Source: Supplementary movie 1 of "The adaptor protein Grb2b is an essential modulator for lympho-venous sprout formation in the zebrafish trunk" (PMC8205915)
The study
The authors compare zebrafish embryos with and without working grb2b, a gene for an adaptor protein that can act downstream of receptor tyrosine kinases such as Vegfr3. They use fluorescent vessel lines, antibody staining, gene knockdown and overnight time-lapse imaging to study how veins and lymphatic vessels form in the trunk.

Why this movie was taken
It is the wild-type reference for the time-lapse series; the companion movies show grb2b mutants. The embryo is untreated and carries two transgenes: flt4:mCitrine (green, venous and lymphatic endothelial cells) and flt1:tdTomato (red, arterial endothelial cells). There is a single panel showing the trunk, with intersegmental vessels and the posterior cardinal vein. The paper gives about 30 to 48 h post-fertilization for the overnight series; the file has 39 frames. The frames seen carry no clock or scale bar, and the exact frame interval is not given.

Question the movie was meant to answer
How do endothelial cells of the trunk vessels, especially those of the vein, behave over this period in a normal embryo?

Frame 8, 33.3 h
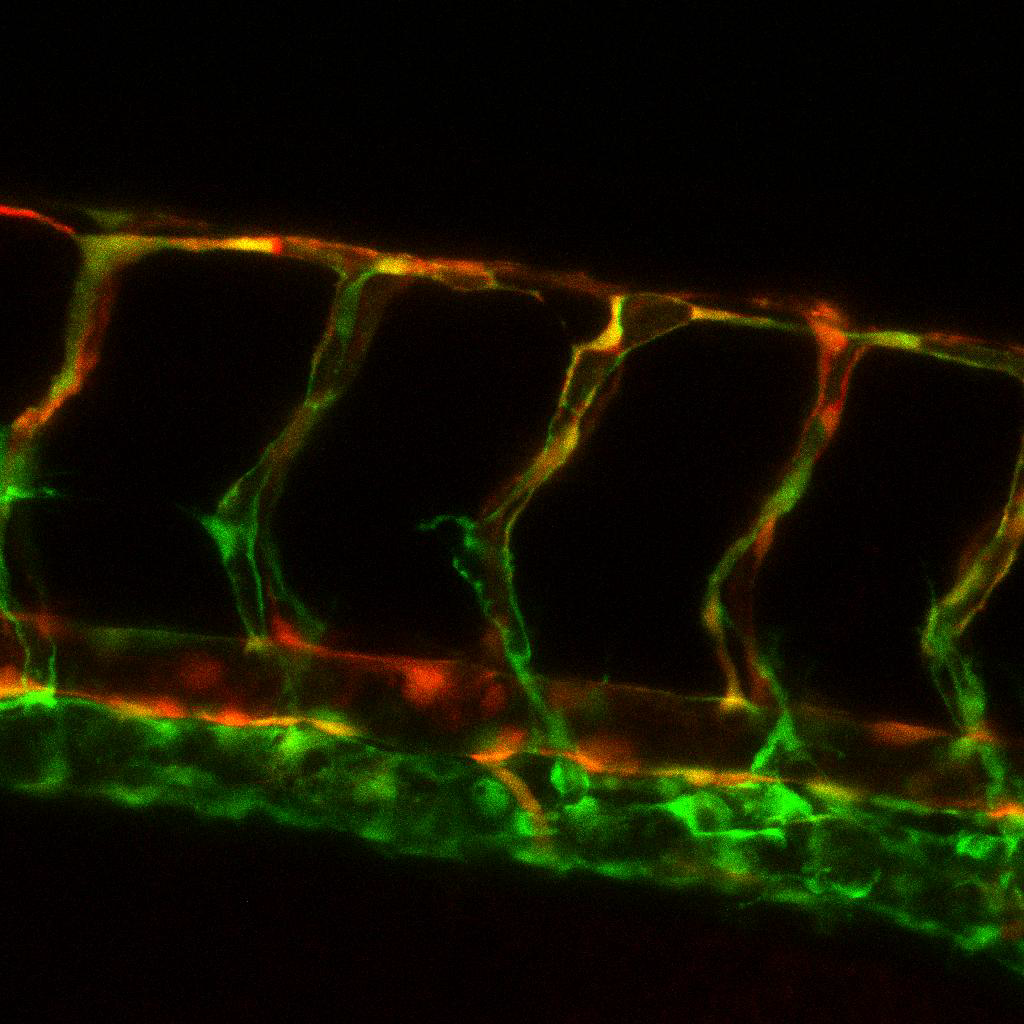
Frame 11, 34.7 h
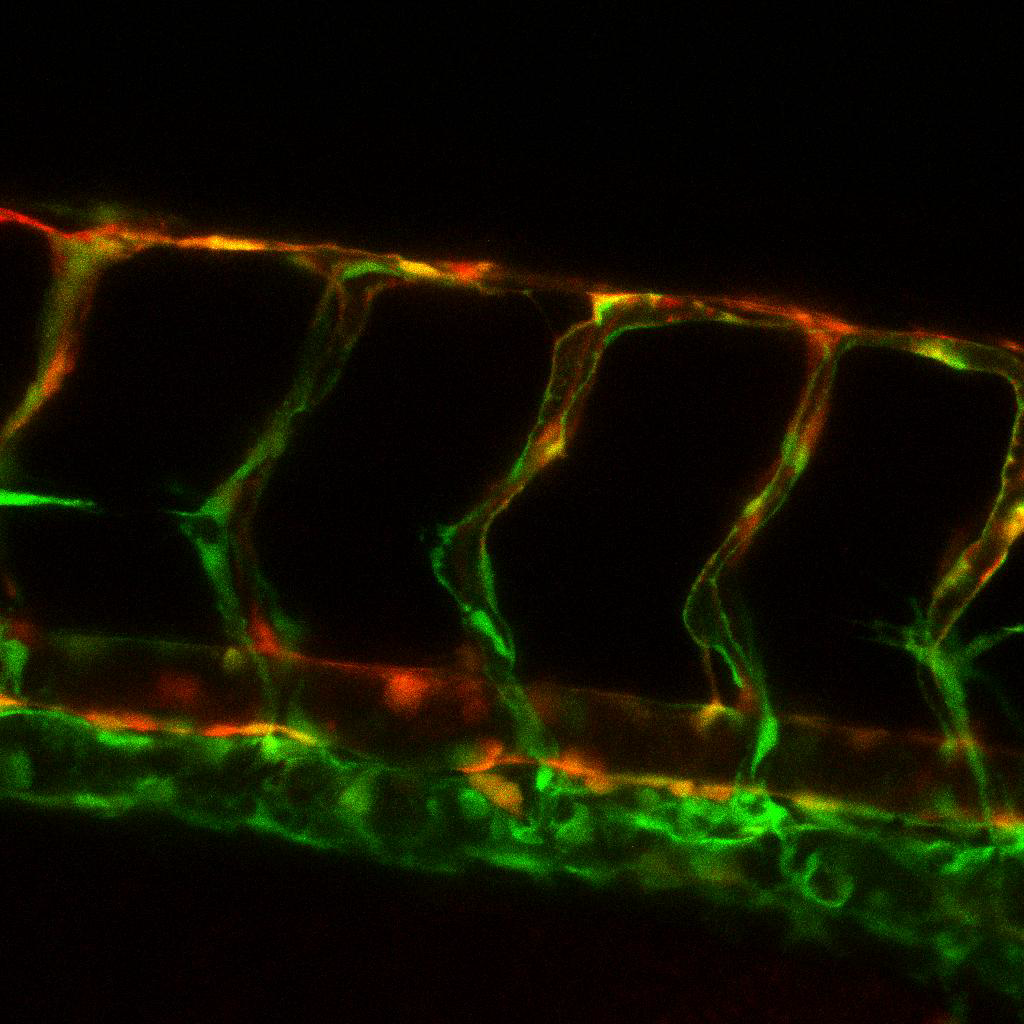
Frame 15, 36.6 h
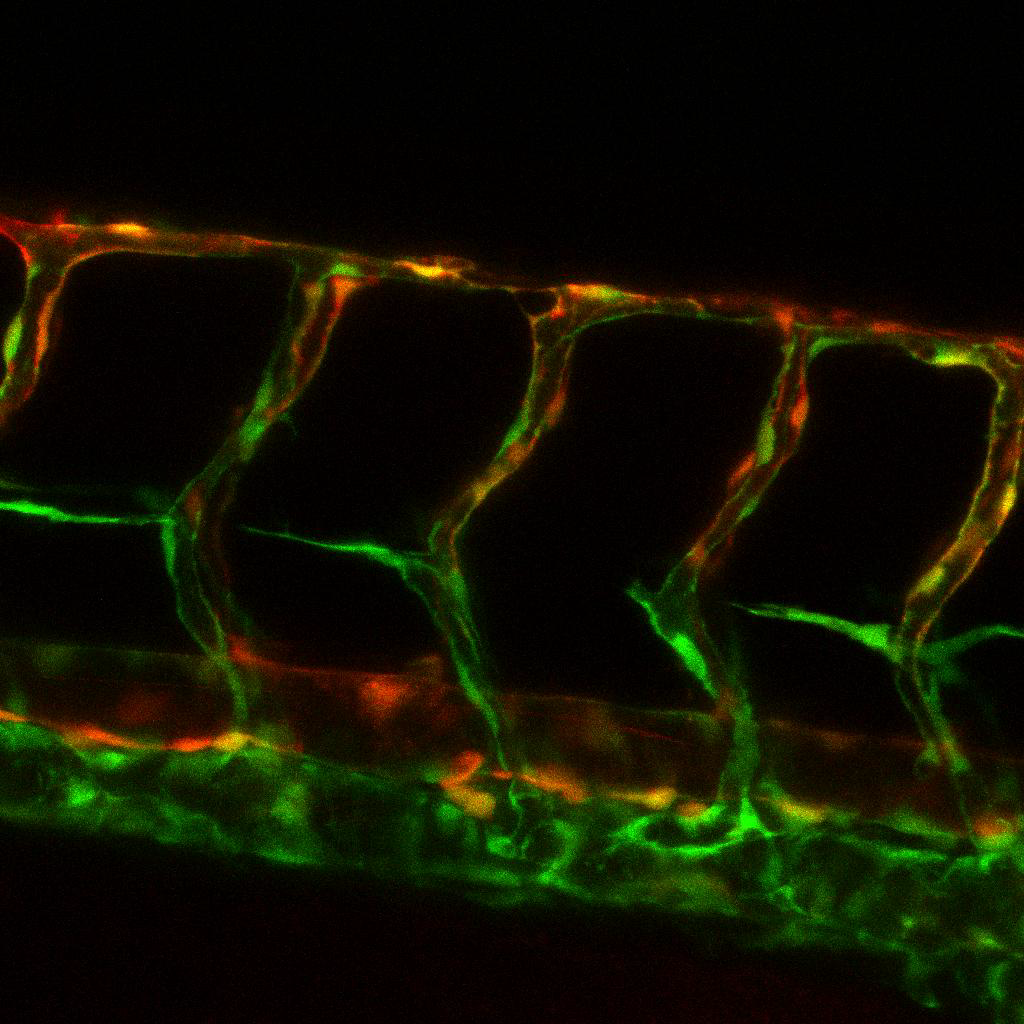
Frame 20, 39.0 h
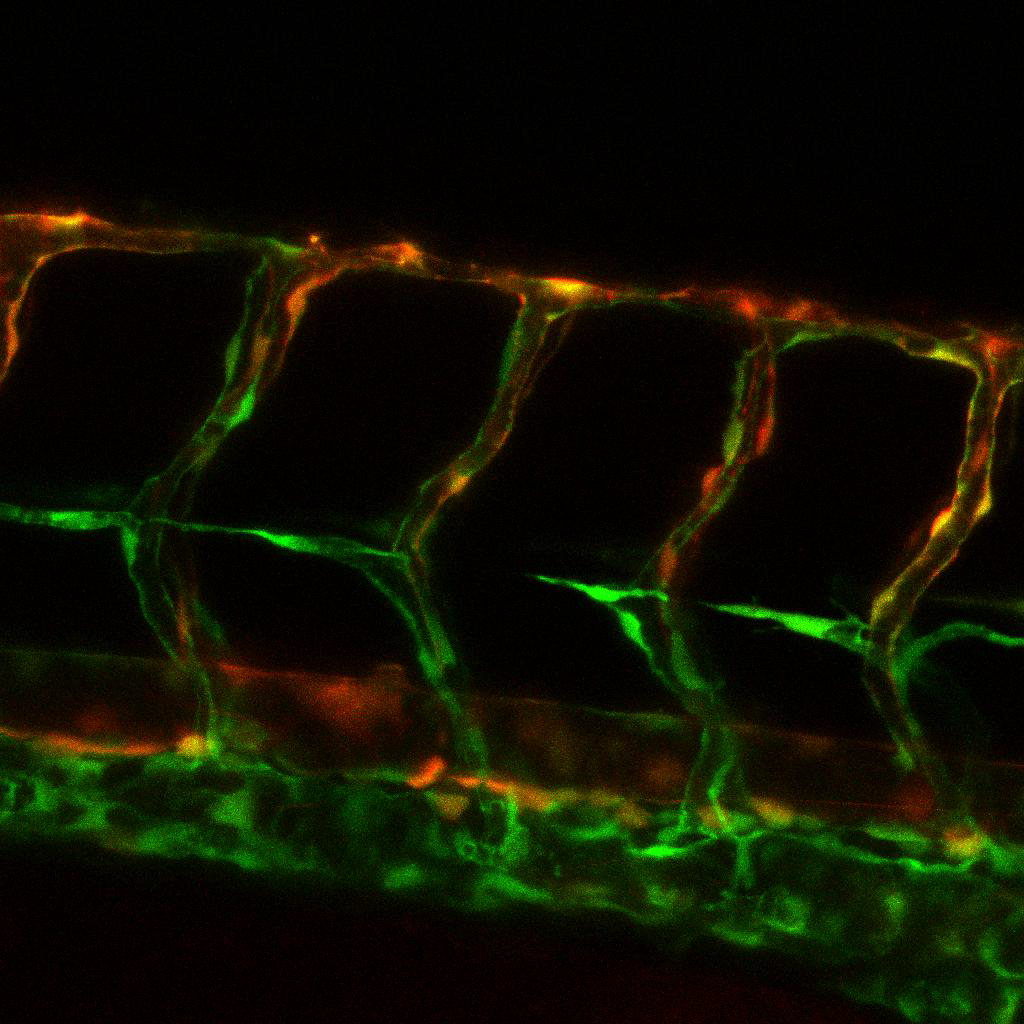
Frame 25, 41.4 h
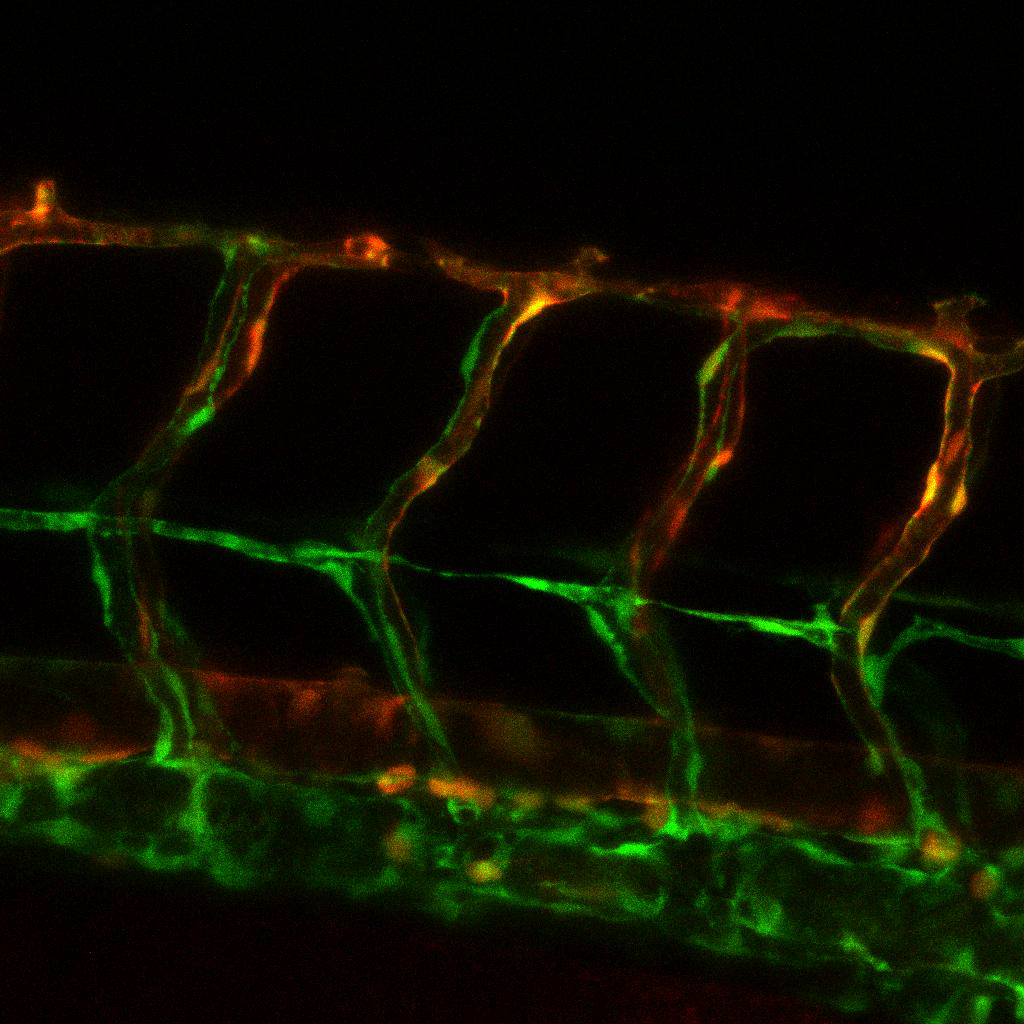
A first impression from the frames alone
One vessel gains a venous root and also supplies myoseptal emigrants. Seen: the strand to the vein broadens between 34.7 and 36.6 h as the aortic leg disappears. A strongly flt4-positive cell on the same flank then probes and extends toward the third vessel. Known: other work reports emigrants mostly where the vessel stays arterial (PMC6737902). Inference: one venous sprout may hold cells of both fates, perhaps sisters, or two sprouts may share the route.

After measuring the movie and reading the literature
One vein sprout joins a vessel, sheds cell
In one normal zebrafish embryo, a sprout from the main trunk vein joins one small vessel and a bright cell then climbs from the join and leaves along the muscle midline, but the movie does not show that this vessel became a vein, and veins that also supply such cells are already described.

What cannot be shown comes first. Whether one sprout yields both a vein and a lymphatic cell needs lineage tracing, a lymphatic marker and flow direction, and this file has none. What follows concerns one vessel in one embryo.

In this wild-type trunk, a sprout from the cardinal vein crosses the aorta and joins the fourth intersegmental vessel at about frames 8-10. The root broadens, though partly because cell bodies pass through it, and two green walls remain to the last frame. At frame 13 a strongly flt4-positive body sits at the joint; it climbs the flank from y 707 at frame 14 to 636 at frame 20 and sends a process along the myoseptum toward vessel 3. It is most likely a sprout cell, since the bright band starts at the joint and the neighbour's own emigrant is visible at the same time. Against this, the segmentation merges it with the root at frame 13, and a fainter green wall already lay above the joint.

One part needs correction. Vessel 4 has two red feet on the aorta. The left one goes (red excess 138 at frame 9, 13 at frame 14). The right one, where the sprout joins, falls to about 25-35, no more than the tube above it in frames 17-27, but late in the movie a red-walled tube again ends at the aortic roof while green walls continue to the vein. Vessel 5, with a kept aortic connection, looks comparable; so does vessel 2, drawn by the authors as a vein. The projection cannot decide between vein, artery with a lymphatic strand, and unresolved three-way connection.

Two bright bodies are seen at frames 13-14 but no division, so sisters, two sprouts or a second vein cell remain open. Four of four vessels examined here have a strand to the vein and a myoseptal extension. Neither mutant movie has an emigrant, including beside the one vessel that becomes clearly venous.

The source paper pictures this very vessel in Fig. 6 as continuous green from vein to myoseptum under a grey upper vessel, but counts vein and lymphangioblast as alternative outcomes. The general finding is in print: Geudens et al. say lymphangioblasts can emerge from a vessel already remodelled into a vein and that a secondary sprout can give both, crediting Isogai et al.. The Vash1 paper repeats it, while finding vein-connected lymphangioblasts frequent in morphants, unlike controls.

Verdict: a real event, partly misdescribed, already known.

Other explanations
1. Two sprouts, or a second vein cell, share the route. For: a second bright body is in the root at frames 13-14. Against: one root strand is visible at frames 3-12. About 15%.
2. Sister cells of one bipotent mother (a version of the best reading, not exclusive with it). For: two bright bodies after one at frame 11. Against: no rounding or division seen; at about 28 min per frame one could be missed. Cannot tell; about 20%.
3. The emigrant is a flt4+ cell already in vessel 4. For: left wall green at frames 3-9 and green wall above the joint at frames 11-12. Against: the brightest body is first at the joint and moves up. About 15%.
4. It came from vessel 5. Against: vessel 5's own emigrant is visible at the same time and its tip reaches vessel 4 only later. About 2%.
5. The vessel stays arterial or three-way, the commoner artery-plus-lymphatic outcome. For: late red tube at the aortic roof. Against: left foot lost, right foot indistinct at frames 17-27. About 45%.
6. Artefact of drift, bleaching or projection: drift is corrected and the climb is far larger than any residual; projection does prevent proof of luminal continuity.

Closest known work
Nearest: PMC6737902 (Geudens 2019, opened). It states that even where a secondary sprout has remodelled a vessel into a vein, lymphangioblasts can occasionally emerge and disconnect from it, that 'a secondary sprout can give rise to both venous and lymphatic structures', credits Isogai 2003, and reports lumenised three-way connections in at least 77.5% of future arterial vessels. Same event and same inference; differs in reporters. Left as new here: nothing beyond one more, less certain, example. The first reader cited only the 'mostly arterial' half of that passage.
PMC7904002 (Vash1, 2021, opened): repeats that one sprout can form a venous vessel and lymphatic progenitors; measures PLs connected to venous vessels, and says this was frequent in morphants, unlike in controls, which counts against it being common in normal embryos; 24% of control sprouts have two nuclei.
PMC6294260 (Weijts 2018, opened): venous cells climb converting vessels against flow and displace arterial cells; sprouts that do not join become lymphatic; no dual outcome in the passages read.
Koltowska 2015 and Isogai 2003: not opened, known only through these papers.

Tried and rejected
Left-foot ridge score falls 47.8 to 12.8 over frames 9-12 but is contaminated by the vessel flank afterwards, so red excess at each foot was used. Root width as a measure of lumen: confounded by bright cell bodies. Red rise in the left window after frame 31: read as wall drift, not a new leg. Thin line at myoseptum level in mutant movie 3: not counted as an emigrant, no cell body. Division at frames 11-14: none resolved. Vessel 4 as a special case: rejected, its neighbours look similar. Right foot as proof of an artery: rejected, not distinct from tube red at frames 17-27.

